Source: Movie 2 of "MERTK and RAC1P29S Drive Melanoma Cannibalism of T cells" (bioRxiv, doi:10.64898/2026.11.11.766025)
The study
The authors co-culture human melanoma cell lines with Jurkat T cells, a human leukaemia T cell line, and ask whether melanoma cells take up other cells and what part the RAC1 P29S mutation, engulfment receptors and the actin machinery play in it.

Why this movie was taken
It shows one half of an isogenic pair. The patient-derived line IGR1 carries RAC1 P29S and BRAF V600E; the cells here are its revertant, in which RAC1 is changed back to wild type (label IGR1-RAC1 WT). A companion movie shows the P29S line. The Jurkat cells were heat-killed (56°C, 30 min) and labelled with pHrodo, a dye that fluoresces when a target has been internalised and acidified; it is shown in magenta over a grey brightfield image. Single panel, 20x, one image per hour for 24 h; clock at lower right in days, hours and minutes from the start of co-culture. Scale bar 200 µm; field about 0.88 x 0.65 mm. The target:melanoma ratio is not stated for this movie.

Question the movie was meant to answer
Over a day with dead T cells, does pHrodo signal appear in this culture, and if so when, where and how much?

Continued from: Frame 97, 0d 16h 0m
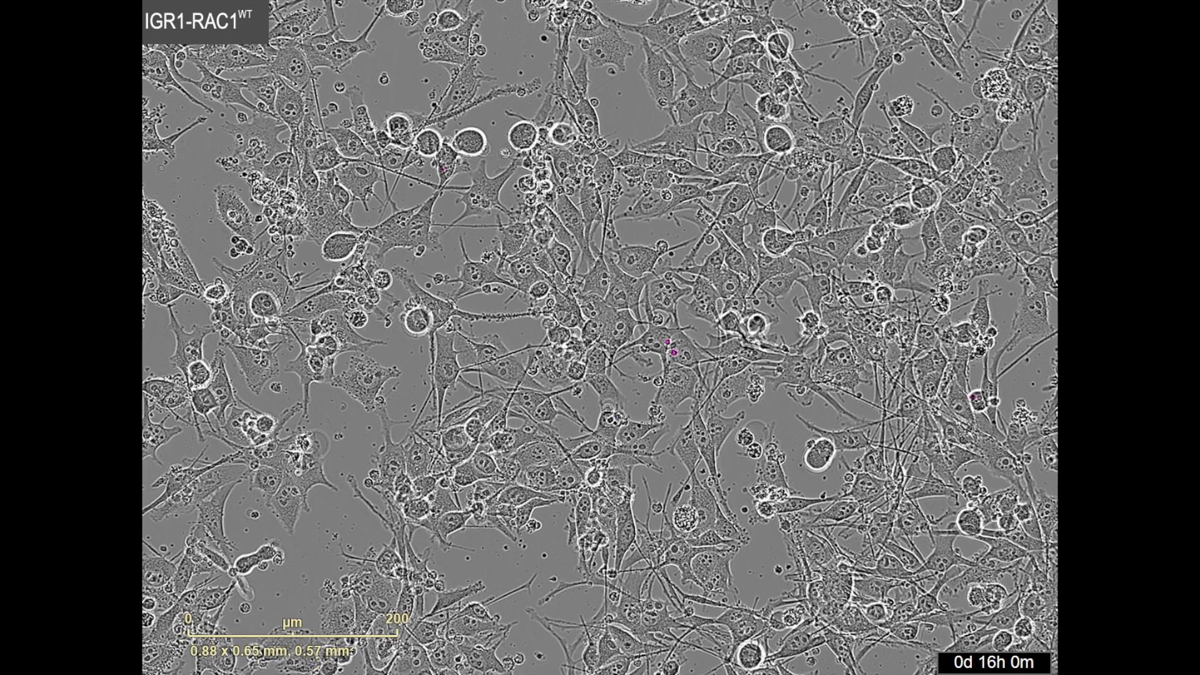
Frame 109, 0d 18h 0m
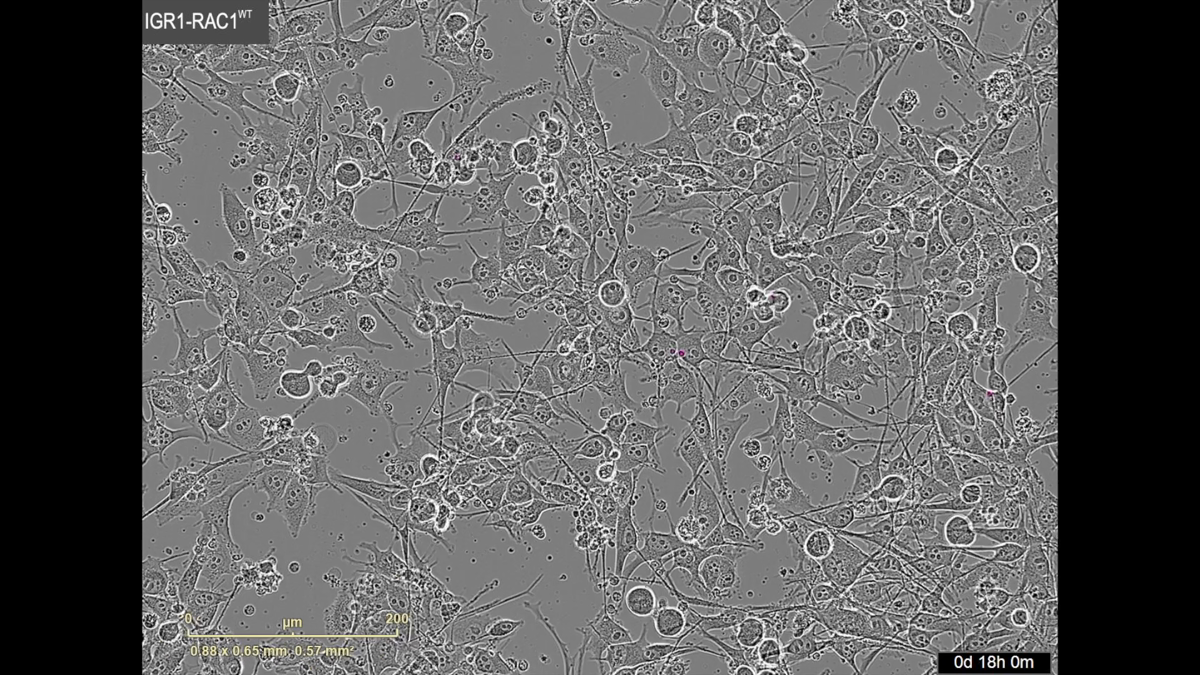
Wild-type RAC1 cells still hold very little acidified cargo, and the probable site first seen at 16 h now looks real. Its speckled pHrodo persists at 17 and 18 h, but its surroundings become a cluster of rounded, lobed bodies, so the signal may belong to a stressed or dying cell as easily as to a healthy engulfer.

The central pair comes as close as 8-9 µm by 18 h but stays two separate dark, acidified bodies, one on each side of the contact between their hosts. They have not fused, as expected for phagosomes in different cells. The crescent site persists as a small spot while its round body flattens, and it then shifts about 13 µm in a still field, so a respreading melanoma cell probably carries it. A faint signal on a round body about 105 µm from the pair may be a new site; it needs another frame.

The layer keeps dividing: several round cells become doublets at 17 h and flatten by 18 h, consistent with cytokinesis and respreading. Elsewhere, a strongly lobed cell newly stands out, either dying or blebbing during division. Most remaining corpses stay dark.

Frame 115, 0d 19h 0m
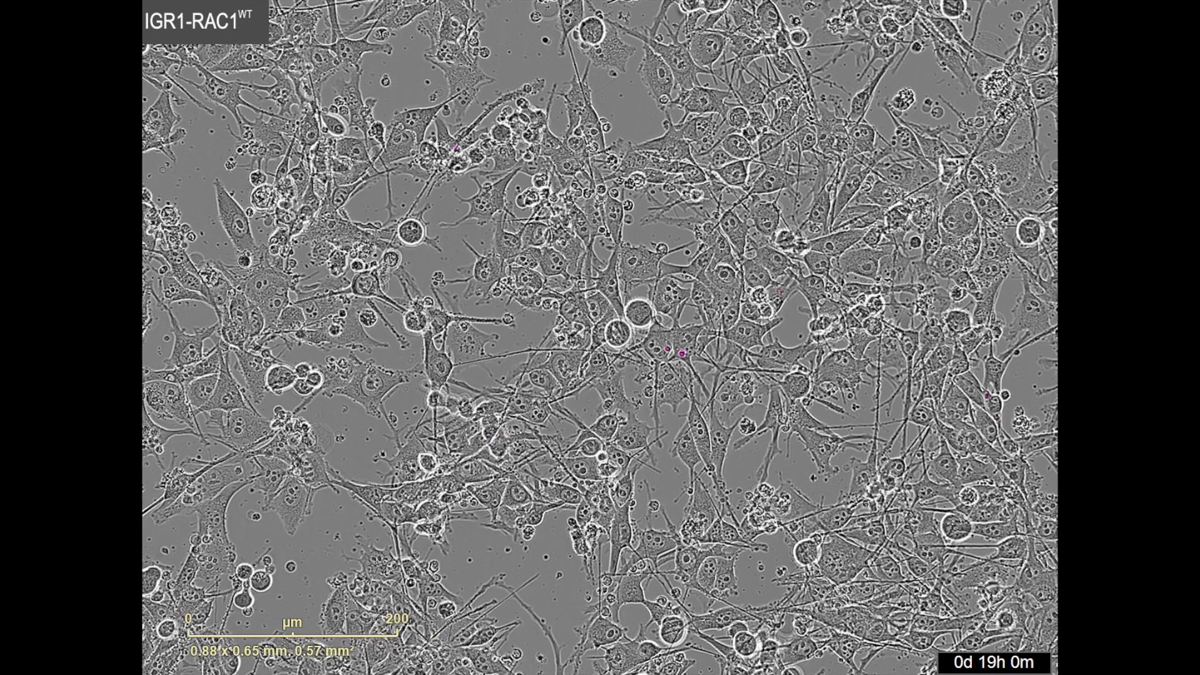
Wild-type RAC1 cells still hold only a handful of acidified targets at 19 h, and the tentative signal of 18 h now looks like a real one. It has strengthened slightly and lies over a newly spread melanoma cell beside an open gap, where a round body stood an hour earlier. Cargo kept by a cell that rounded and respread fits best.

The central pair moves apart again, from 8-9 to about 15 µm, with each spot still in its own touching cell. The speckled site is now a more distinct spot beside a changing cluster of round bodies, consistent with continued acidification or better focus. The crescent site persists. A bare trace of signal also lies in the region where the third patch was lost at 13 h.

Melanoma cells keep rounding: two large round cells stand beside the pair where one stood nearby before. Both are about full size, so this is more likely a second cell rounding than newly divided daughters. Most remaining corpses stay dark.

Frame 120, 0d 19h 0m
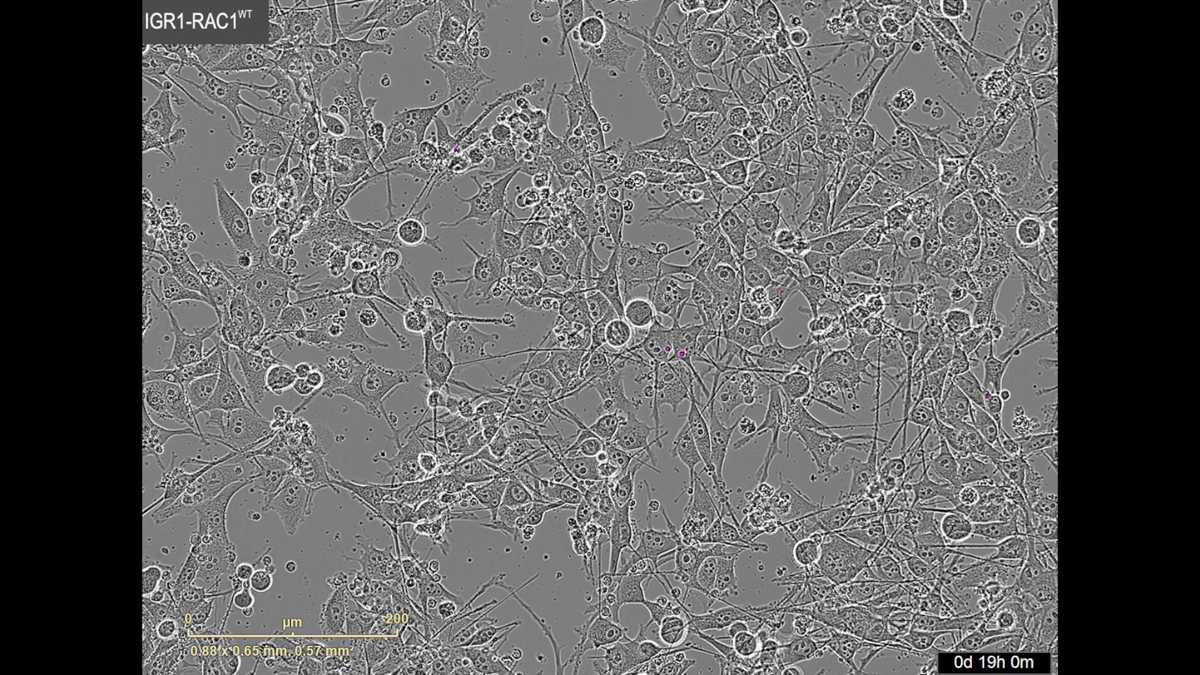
The culture has no new behaviour to report: the clock still reads 19 h and every melanoma cell, round body and corpse keeps its place and shape, so this is the same hourly image held on screen. No biological time has passed.

The pHrodo signals are therefore also unchanged: the central pair, the speckled site, the crescent site and the small site beside the gap. Seeing that last one again is not independent evidence that it is acidified cargo. The two large round cells beside the pair cannot yet show whether they are dividing, which needs the next hourly image. The reading of rare acidification with wild-type RAC1 stands as it was, neither strengthened nor weakened.

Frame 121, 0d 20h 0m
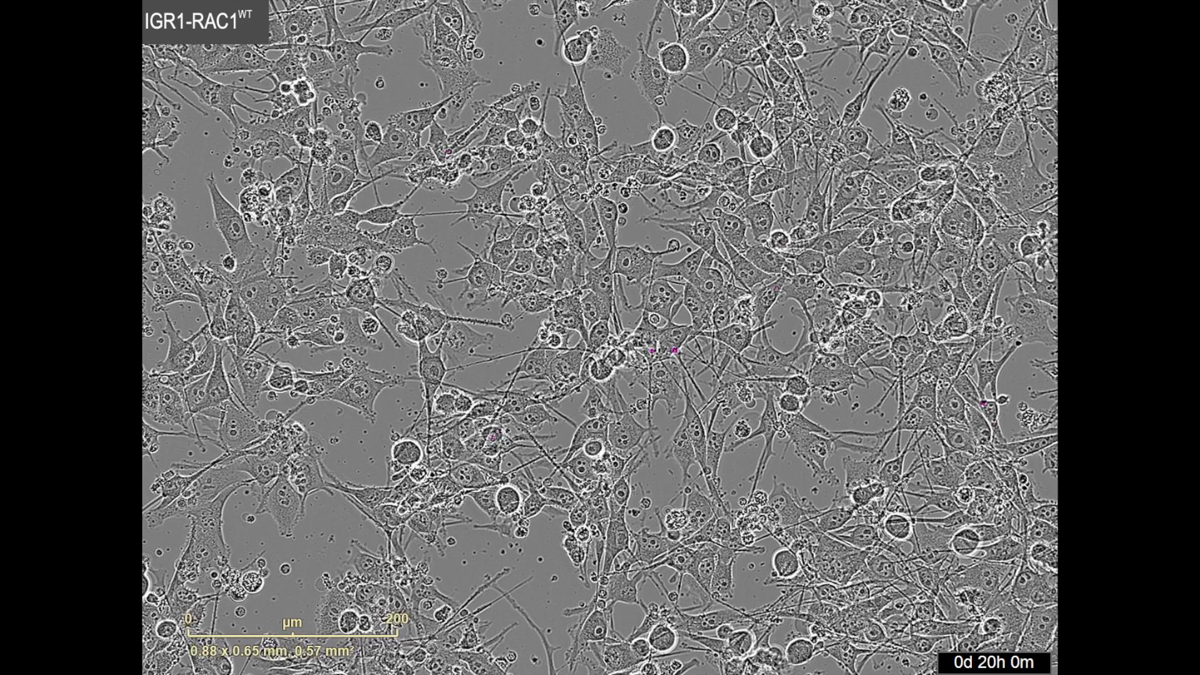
Wild-type RAC1 cells probably still hold cargo that seemed lost: a faint, speckled pHrodo patch is now clearer over a rounded body about 195 µm from the central pair, with a trace already there at 19 h. It lies within about 25 µm of where the third patch was last traced at 13 h, once whole-field shifts are allowed for, so retained, out-of-focus cargo fits better than release or degradation, although a new acidified fragment is possible.

The central pair separates again, from about 15 to 22 µm, as its two host cells and their neighbours reorganise. The crescent site persists, the small site beside the gap is seen for a third hour about 115 µm from the stronger spot, and the speckled site is dimmer but still a distinct spot, now at the margin of a spread melanoma cell.

The two round cells beside the pair give way to a doublet with lobed, granular material, consistent with one dividing and the other respreading or blebbing. Many others newly round up, and one shows a metaphase-like bar. Proliferation continues, yet most remaining corpses stay dark.

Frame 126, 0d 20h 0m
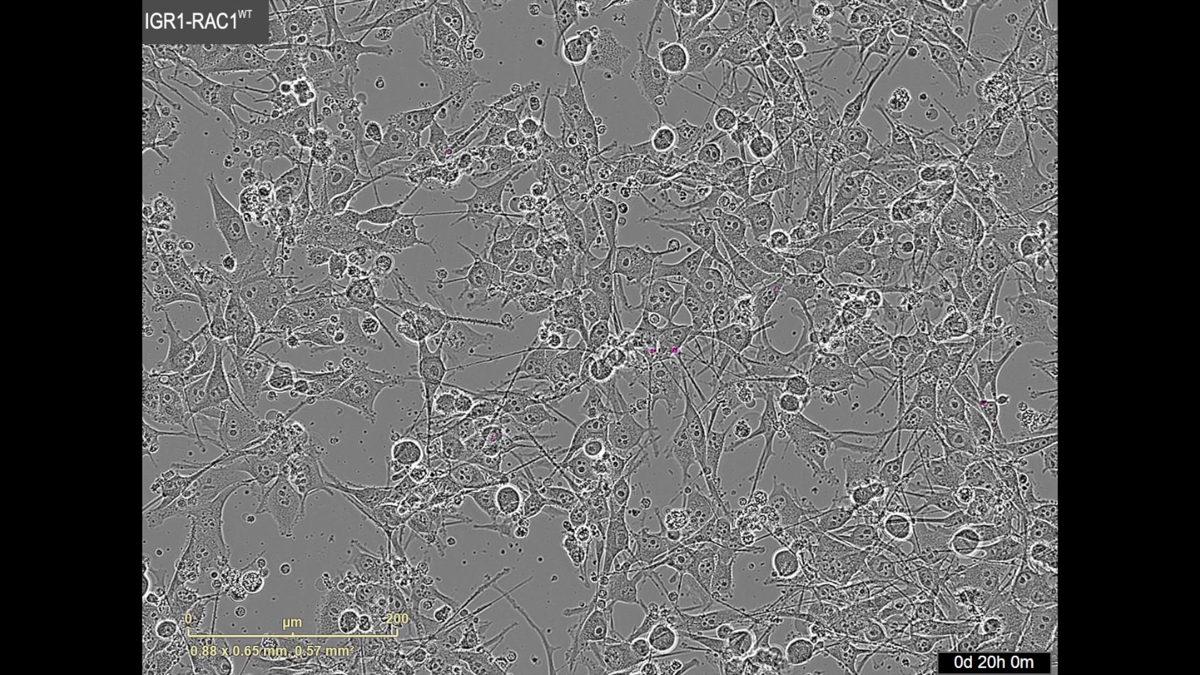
The culture shows no new behaviour: the clock still reads 20 h and every melanoma cell, doublet and corpse keeps its place and shape, so this is the same hourly image held on screen. The slightly firmer look of the faintest pHrodo specks is therefore display variation, not further acidification.

The faint speck beside the open gap shows how little cargo some sites hold. It lies over a spread melanoma cell close to that cell's margin, and its place has barely changed relative to the gap since 19 h, so a small acidified fragment retained by that cell is the best reading. It is near the detection limit. Even counting it, detectable acidified cargo with wild-type RAC1 stays at six sites.

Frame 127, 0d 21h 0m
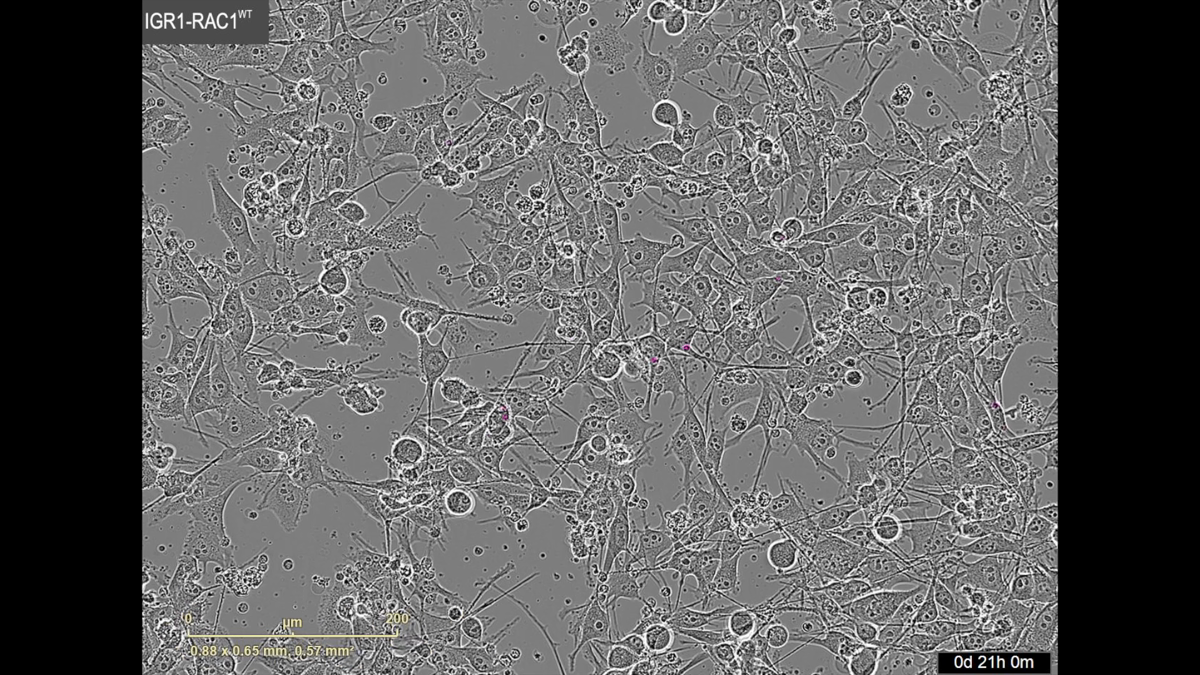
Wild-type RAC1 cells still carry only a few acidified targets at 21 h, and the recovered third patch now looks more convincing. Its pHrodo signal strengthens into a main clump with smaller pieces along one side of a lobed body, and the clump moves about 20 µm against the layer. Cargo held in a moving, rounding cell fits, whether through more acidification or better focus. The lobed host could be blebbing or dying, however, so healthy internalisation remains unproven.

The central pair spreads from about 22 to 33 µm as its two hosts draw apart. The site beside the gap persists about 110 µm from the stronger spot and brightens. The crescent site persists, and the speckled site is faint but still in place. A new faint signal lies against one dense, bright-rimmed body of a doublet roughly 140 µm from the pair; it needs another frame.

Nearby, a well-spread melanoma cell retracts within the hour into a granular, blebbed body, probably dying. Elsewhere, a round cell with a metaphase-like bar at 20 h is no longer round, consistent with mitotic exit. Most remaining corpses stay dark.

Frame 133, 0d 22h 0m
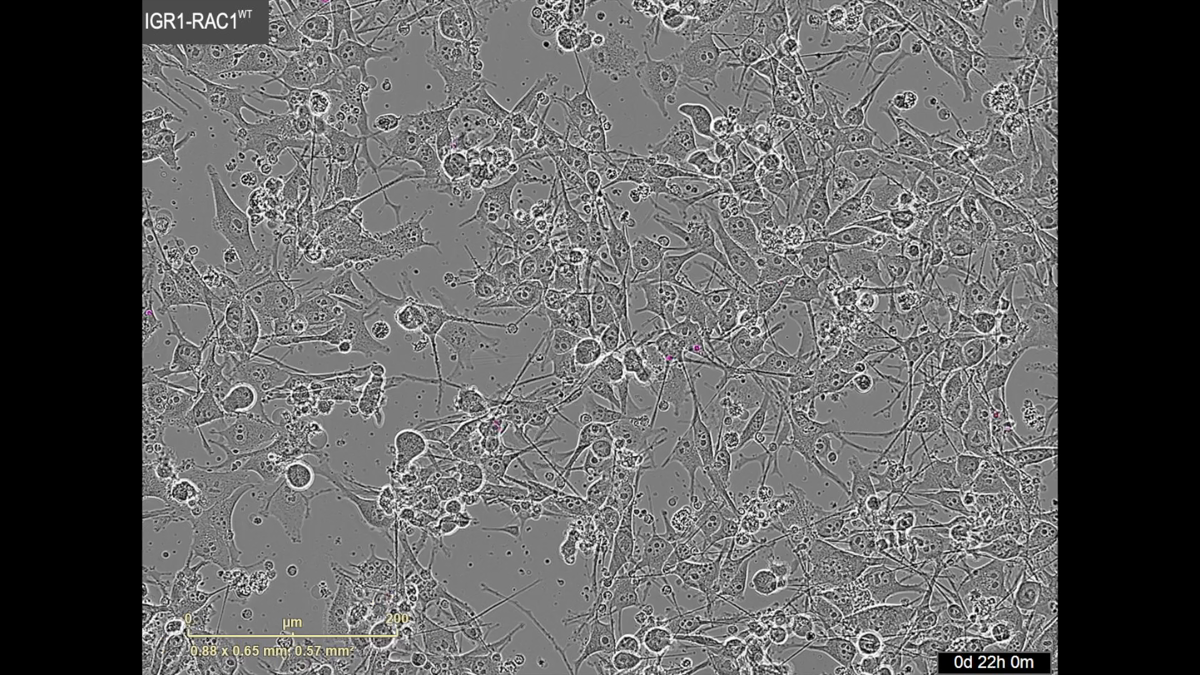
Wild-type RAC1 cells still hold only scattered acidified cargo at 22 h, though pHrodo is now detectable at a few more places. Two spots appear at the edges of the field; moving cells, or the 6-7 µm shift of the whole field this hour, could have brought them in, so they are weak evidence for new uptake. The speckled site persists above a cluster of rounded cells, about 300 µm from the stronger spot of the central pair.

The central pair closes from about 33 to 28 µm, each spot still in its own spread cell. The third patch stays visible. The crescent site, near the far edge, now shows two small signals, perhaps fragments of one cargo or two targets. The speck beside the gap is barely detectable.

The bright doublet that carried a faint signal at 21 h has turned into granular blebs without pHrodo, probably a dying cell, so that candidate was cargo lost with its host or a stain on a dying body rather than lasting uptake. Other cells newly round up. Most remaining corpses stay dark.

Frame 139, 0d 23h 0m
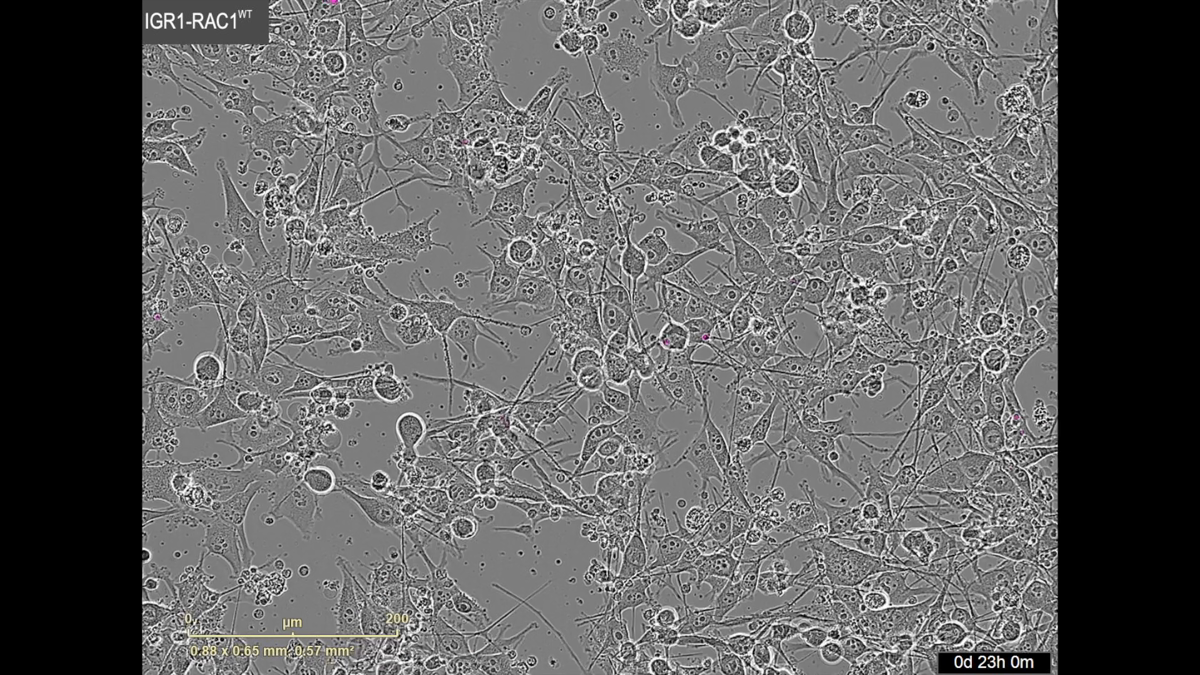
Wild-type RAC1 cells retain their few acidified targets at 23 h, with no convincing new pHrodo site. The central pair separates from about 28 to 38 µm as the cell that has held the weaker spot rounds up, probably entering mitosis. The spot stays within this cell's margin, while the stronger one lies in the spread neighbour on the other side, confirming separate hosts. The third patch fades to a faint trace, which could be defocus or weaker signal. The speck beside the gap is faintly visible again, so its near loss at 22 h was probably defocus. One of the edge sites is now the brightest signal in view, but it is cut off by the field's border and its host cannot be judged.

The whole layer, debris included, shifts about 11 µm this hour, so only changes in spacing and position within a cell say anything about cargo.

Beside a large teardrop-shaped cell, a cluster of rounded bodies gives way to spread cells with visible nuclei, suggesting that many were viable and respreading. A large round cell near the pair is replaced by a doublet, consistent with division. Most remaining corpses stay dark.

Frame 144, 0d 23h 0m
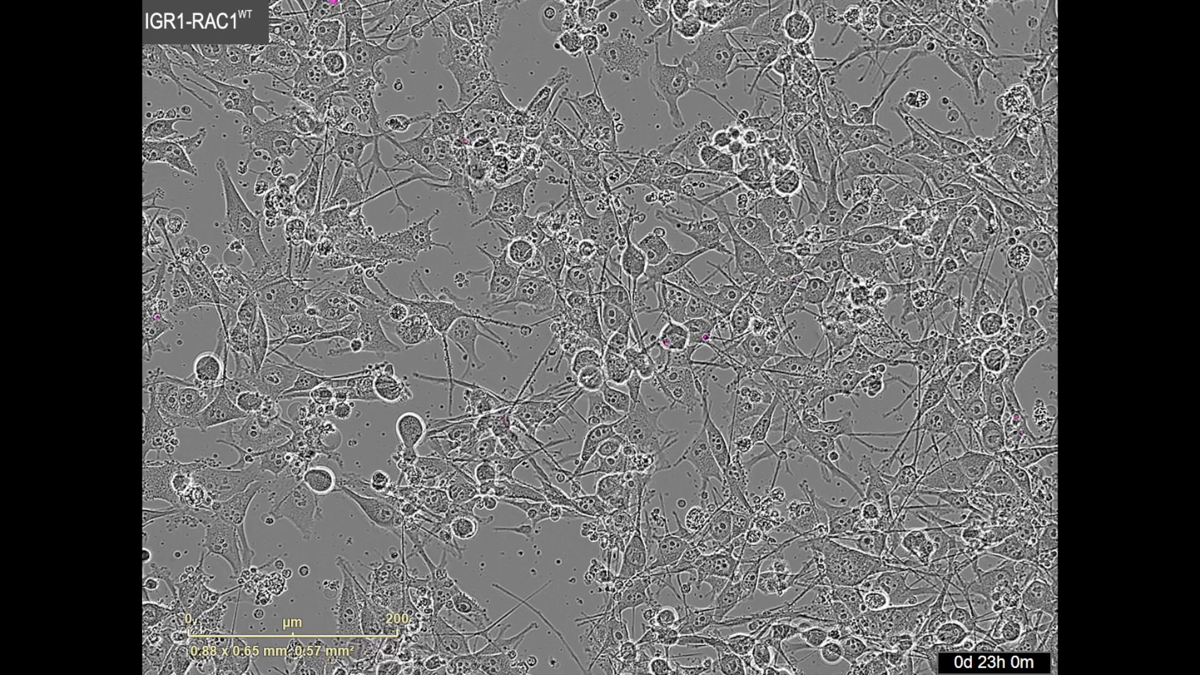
The culture shows no new behaviour: the clock still reads 23 h and every melanoma cell, doublet and corpse keeps its place and shape, so this is the same hourly image held on screen. The newly rounded host of the weaker central spot therefore cannot yet show whether it divides, or where its cargo would go.

Over the day so far, wild-type RAC1 cells show their first acidified cargo at 3 h and reach only about nine scattered sites, most of them weak. Completed uptake therefore seems possible but rare. Intact dark corpses have meanwhile become several-fold fewer, so late uptake is also limited by what is left to eat, and the disappearance of corpses cannot by itself be read as engulfment. Whether RAC1 limits uptake needs the P29S companion, and dark corpses could still be engulfed but not acidified.

